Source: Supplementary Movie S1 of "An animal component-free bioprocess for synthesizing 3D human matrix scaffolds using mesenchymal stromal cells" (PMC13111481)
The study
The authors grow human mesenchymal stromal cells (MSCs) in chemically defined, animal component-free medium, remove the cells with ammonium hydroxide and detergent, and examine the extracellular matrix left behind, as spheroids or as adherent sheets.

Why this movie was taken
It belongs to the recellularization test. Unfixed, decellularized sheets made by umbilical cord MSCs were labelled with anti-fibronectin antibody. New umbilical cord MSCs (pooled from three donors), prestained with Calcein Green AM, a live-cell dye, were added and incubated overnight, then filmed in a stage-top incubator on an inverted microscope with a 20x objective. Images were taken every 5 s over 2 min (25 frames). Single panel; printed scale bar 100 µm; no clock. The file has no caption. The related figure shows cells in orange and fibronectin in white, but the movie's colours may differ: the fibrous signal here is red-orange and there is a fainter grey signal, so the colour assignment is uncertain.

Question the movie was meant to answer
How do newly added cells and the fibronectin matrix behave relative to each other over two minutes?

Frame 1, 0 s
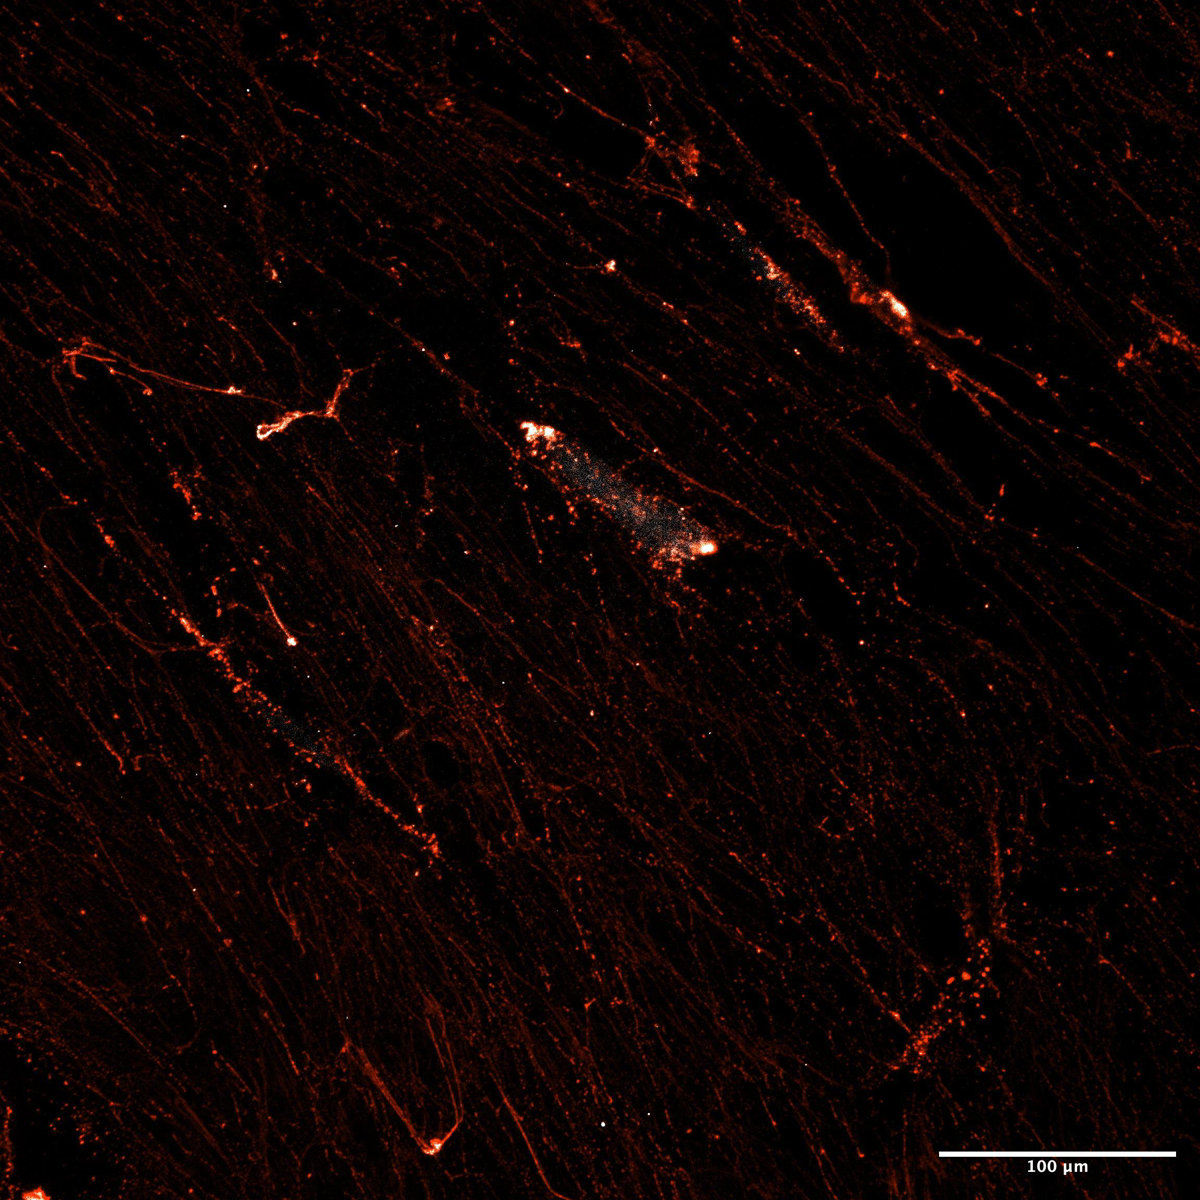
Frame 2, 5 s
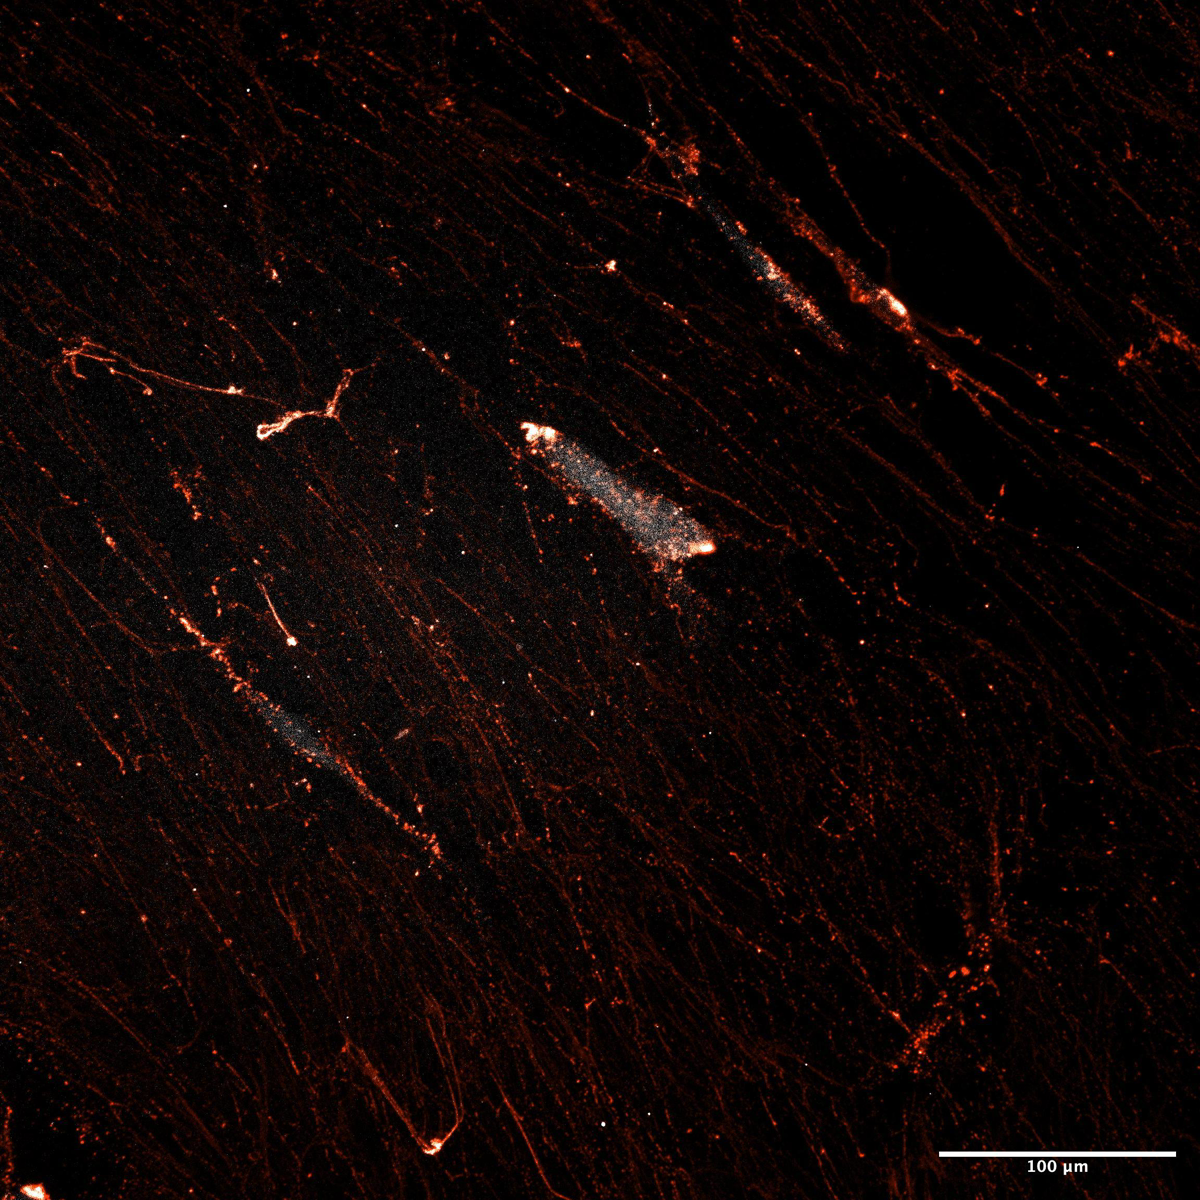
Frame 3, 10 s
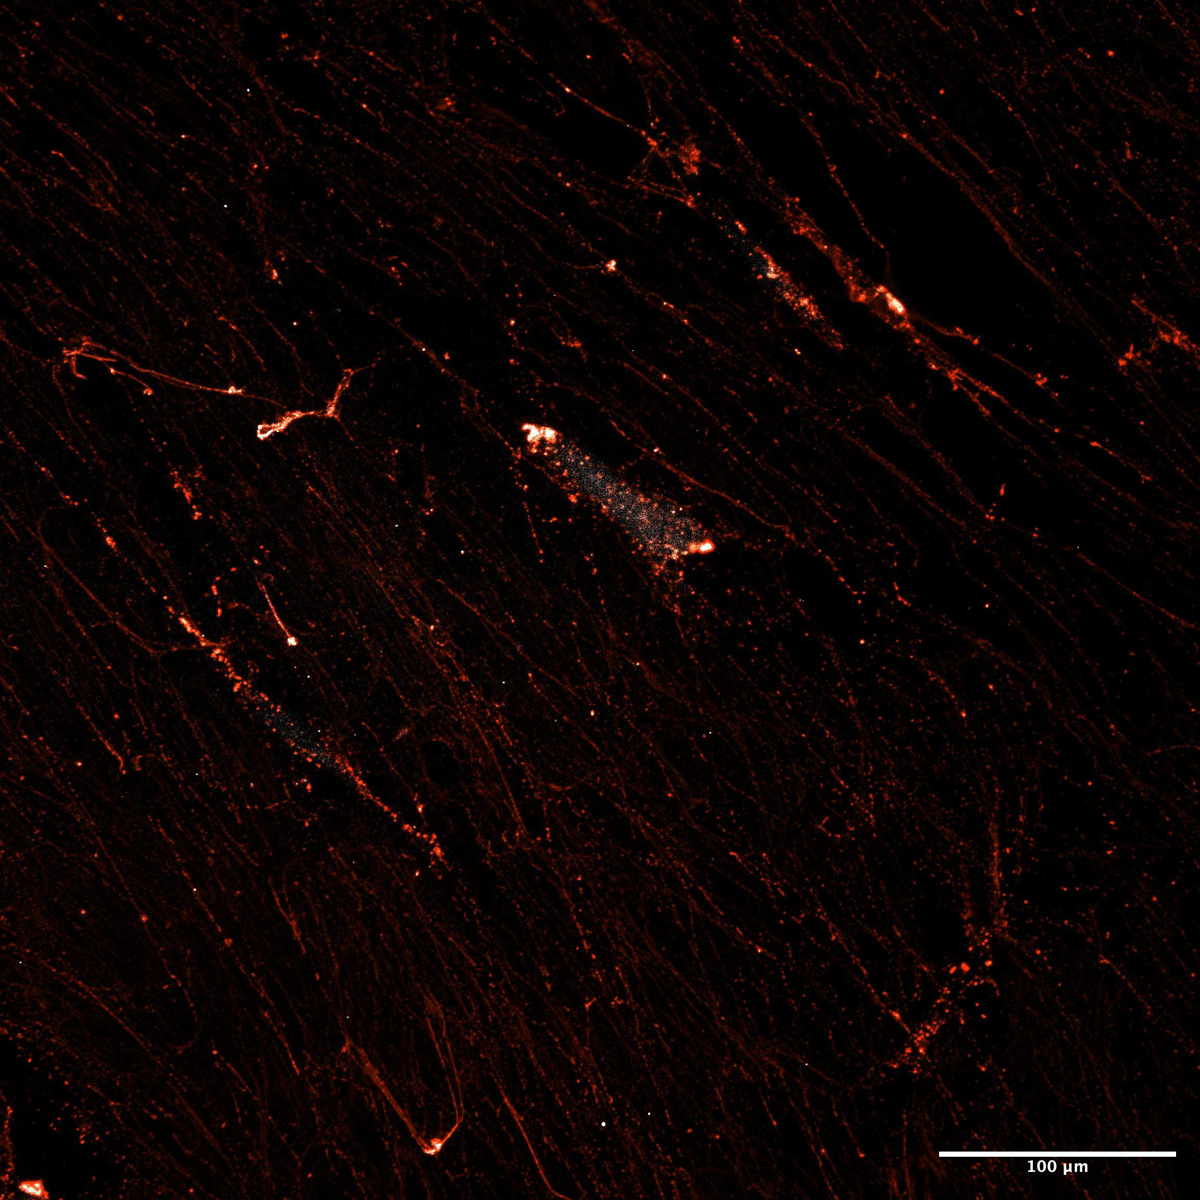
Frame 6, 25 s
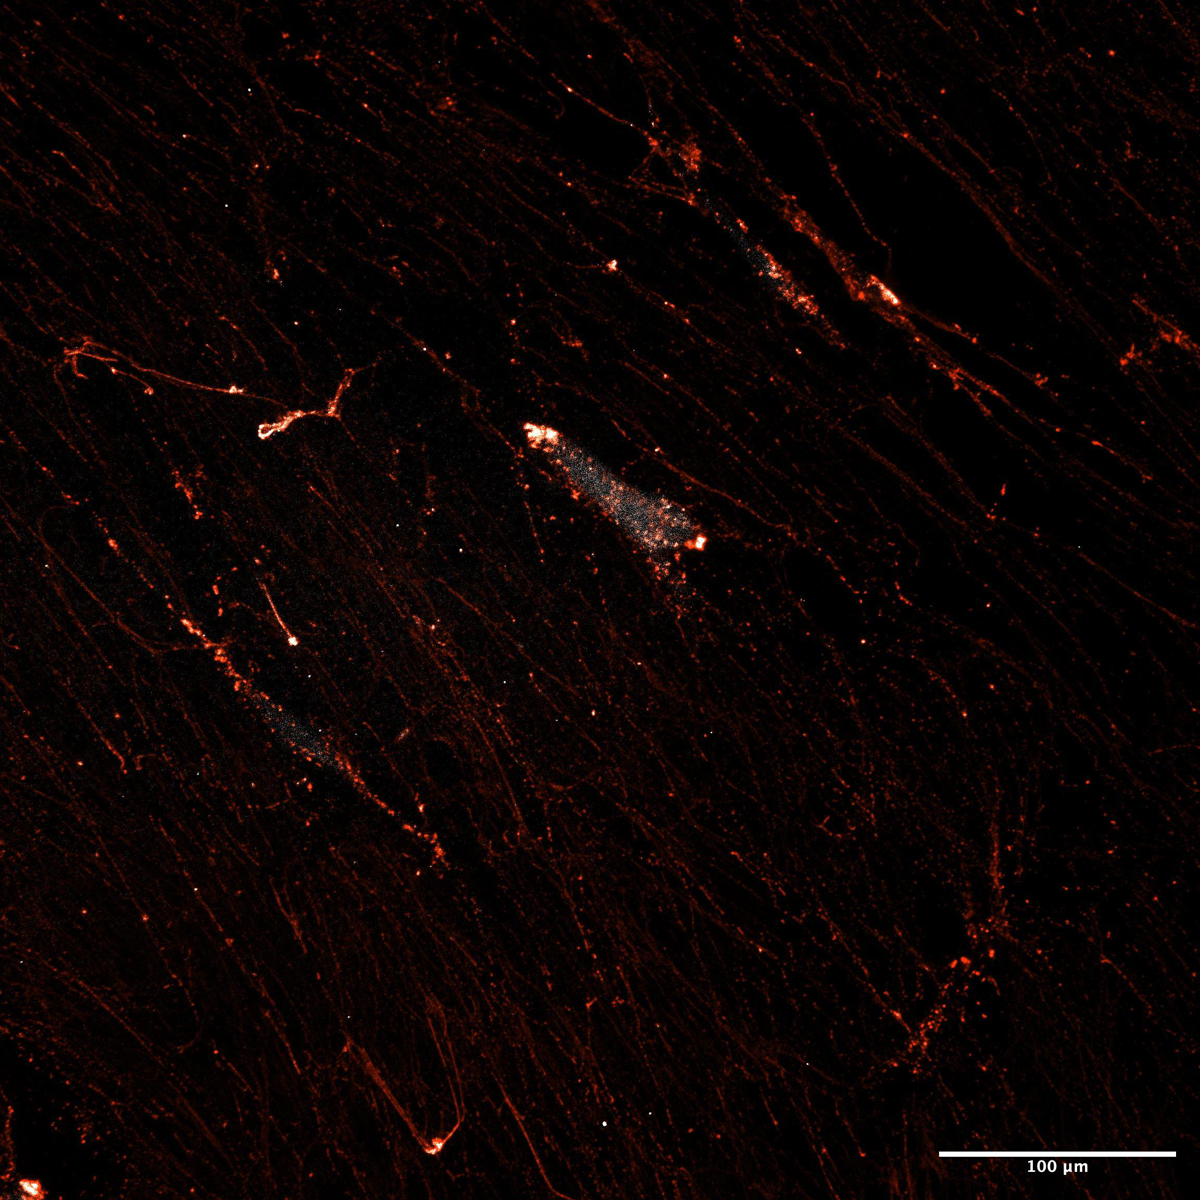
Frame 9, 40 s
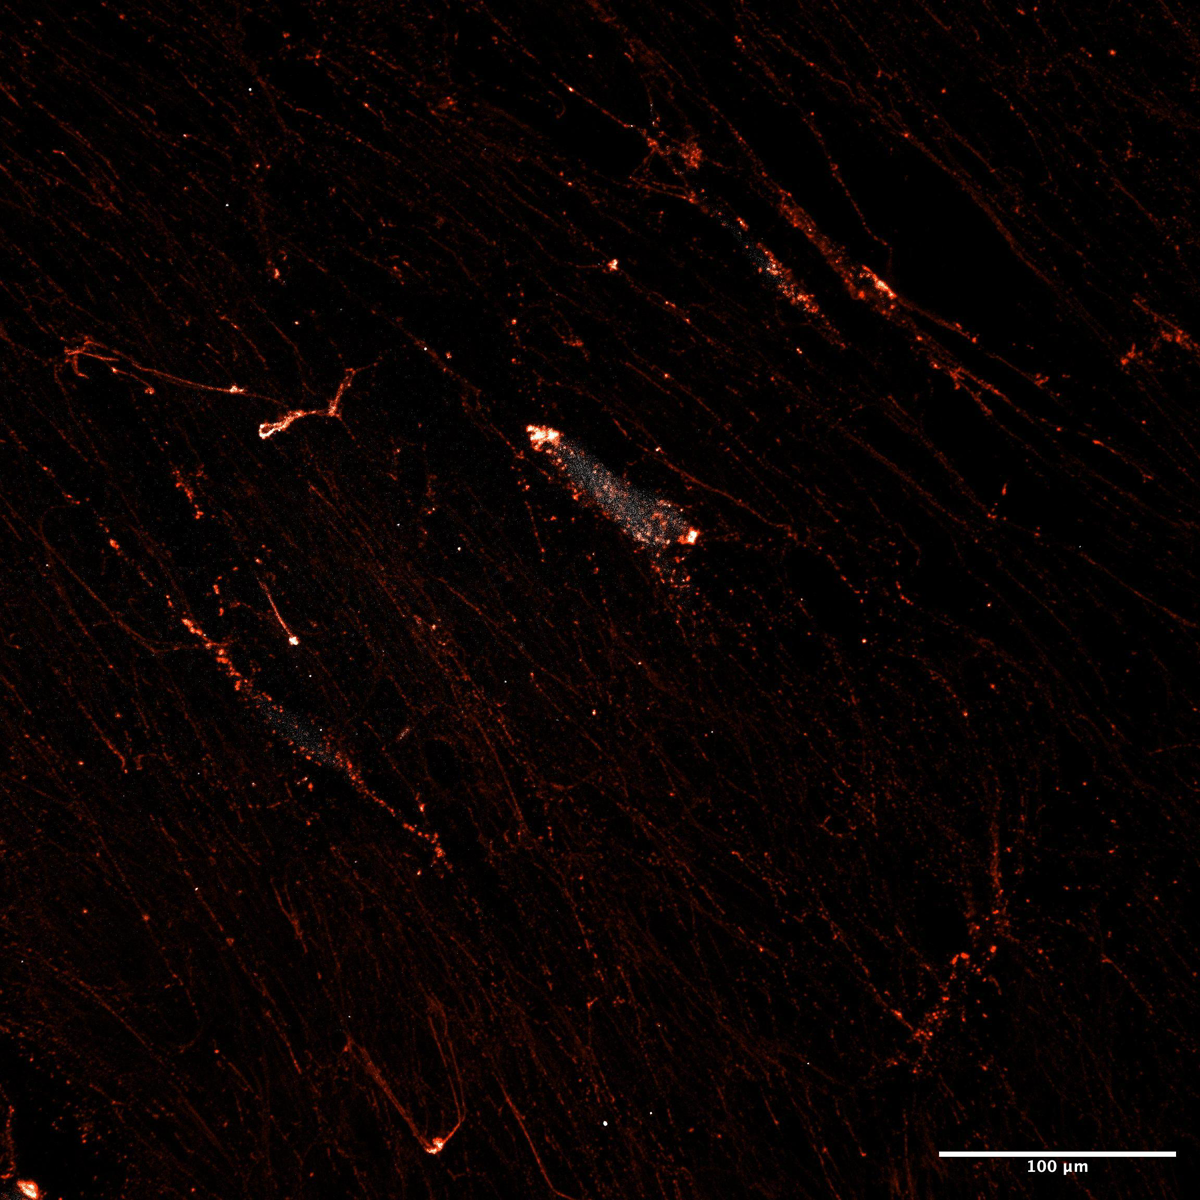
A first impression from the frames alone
The most persistent fibronectin transport occurs where no labelled cell is visible. Seen: clumps on the lower arm travel along the branch toward its junction in every interval (about 20-27 µm by my earlier tracking), while the smooth, straight upper arm barely moves. Neighbouring fibrils stay put. The directed motion has no visible carrier and no reversal, unlike the central cell. Inference: a thin retracting process, a new MSC that lost or never retained calcein, or a donor cell or cell remnant that survived decellularization could be hauling the matrix. Passive recoil of a cut fibril should slow down instead of continuing for two minutes. If a surviving donor cell is responsible, the claim that the sheet is cell-free would be affected.

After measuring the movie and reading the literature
Matrix specks move beyond the visibly labelled cells
At one spot in one film, bright specks of matrix protein slide up to about 30 micrometres in two minutes with no dye-marked cell visible; an undetected cell pulling in a process is the likeliest cause, but no cell was seen.

The decisive tests are missing: this film has no transmitted light, membrane or nuclear dye, donor label or unseeded control, and the one available carrier test, calcein, was negative. What can be said is about one site in one movie.

There, about 250 µm from the central cell, fibronectin puncta move along the lower arm of a branch. After drift correction, 24 of 90 tracks moved more than 4 µm, up to 29.8 µm, nearly straight and toward the junction; 1 of 46 on the upper arm reached 4 µm, and none of 362 nearby matrix tracks exceeded 2.6 µm. A second method without tracking found forward motion in 24 of 24 intervals in two patches and none in static controls. So the observation stands, including that this site outlasts the others: 8 tracks still advanced in the last 35 s, against 1, 3 and 5.

The cause is not shown. A contracting process of a newly added cell is likeliest (about 65%): clumps pass fixed lines and bunch together, and similar puncta move at all four labelled bodies. But no cell was seen. Calcein varies widely between those bodies, so a dimmer one is plausible, yet even the weakest brightens with the calcein channel in frame 2 and the target does not. Two core blocks showed a marginal excess that red spill could produce. Channel haze is nearly absent at the target, hinting at poor sensitivity, though a labelled cell outside the haze is visible. Brief loading followed by overnight culture could leave a cell dim; that was not tested.

Recoil also remains possible (about 15%). The first reader argued that recoil would slow; in fact 11 of 14 long tracks slow and 8 of 14 fit an exponential, while 4 do not and 3 speed up. A process shortening into a fixed junction could slow too.

A surviving donor cell is improbable (3%). Nuclei fell by 95.8% rather than 100%, but ammonium hydroxide and Triton destroy membranes, and a residual nucleus is not a contractile cell.

The paper reports fibronectin relocation at three other sites of this movie, not this one. Its sentence that fibronectin stays static without cell movement is challenged only if calcein marks every cell. Cell-driven fibril motion and rear retraction in cell-derived matrix are known. What remains is one measured, unexplained site, and a caution that absence of displayed calcein does not prove absence of a cell. Transmitted light, a membrane dye and an unseeded sheet would settle it.

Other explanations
1. Passive or viscoelastic recoil of a released strand (about 15%, raised from 5%). For: 8 of 14 long tracks fit exponential slowing, tau 31-249 s; 11 of 14 slow. Against: 4 of 14 do not decay, 3 of 14 speed up; mid and front patches advance in 24 of 24 intervals, 8 µm/min in the last 30 s. Not refuted: a slow recoil could do this.
2. Process of a labelled cell whose body is out of plane or field (about 12%). For: motion toward the junction, smooth upper arm. Against: no calcein continuity seen. Untested.
3. Donor cell or contractile remnant (about 3%). For: nuclei fell 95.8%, not 100%; 10 counted in the example field; no donor label. Against: 30 min in NH4OH and 0.5% Triton, then more Triton in staining; residual nuclei are not live cells (established knowledge).
4. Pulling at a distance by visible cells (about 2%). Against: 0 of 362 intervening matrix tracks moved >2.6 µm.
5. Flow or loose debris (about 2%). Against: confined to the branch; neighbours static.
6. Drift, focus or bleaching (<1%). Against: uniform drift <2 µm; two methods agree.

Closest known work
Nearest: PMC13111481 (source, opened): same movie, FN relocation by reseeded MSCs at three sites. Left as new: one unreported site without detected calcein, with speeds; the cause is untested.
PMC6759523 (opened): live imaging of collagen and review of FN imaging; local fibril motion attributed to cell motility or protrusion. Same kind; bone cultures, over hours to days.
PMC6863396 (opened): active rear retraction of cancer cells in FN-containing cell-derived matrix. Same candidate process; passages read track no FN puncta.
PMC3741624 (opened): hMSCs pull on FN fibrils, by strain/FRET; no transport without a visible cell.
PMC4361054 (opened): fibroblast rear retraction and contraction on synthetic fibres.
PMC12055646 (opened): viscoelastic FN fibrils after NH4OH/Triton extraction; bears on recoil, no such motion.
PMC4728102 (opened): endothelial cells filmed on decellularized FN matrix at 15 min intervals; cells tracked, not FN.

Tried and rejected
Drift or warping: rejected by four-region registration. Duplicate frames: none. Tracking error: rejected by independent patch correlation with static controls.
Recoil: my first fits counted 5 decaying tracks, but several optimizer fits had stopped short. A full scan of time constants gives 8 of 14. The earlier statement that decay was uncommon is withdrawn; recoil stays open.
Hidden calcein: flash subtraction, lock-in with 45 null blocks, red-matched puncta, unsaturated-pixel flash and grey-pixel count (0-1 pixels per frame at the target; 32-215 at the upper-right cell; but only 0-4 at the second body, so that count is insensitive). No secure signal. The marginal core-block excess is reported, not used. Hull blue exceeded ring (2.26 vs 1.45, frame 1) without a matching flash, probably red spill.
Literature searches returned no report of this exact event.

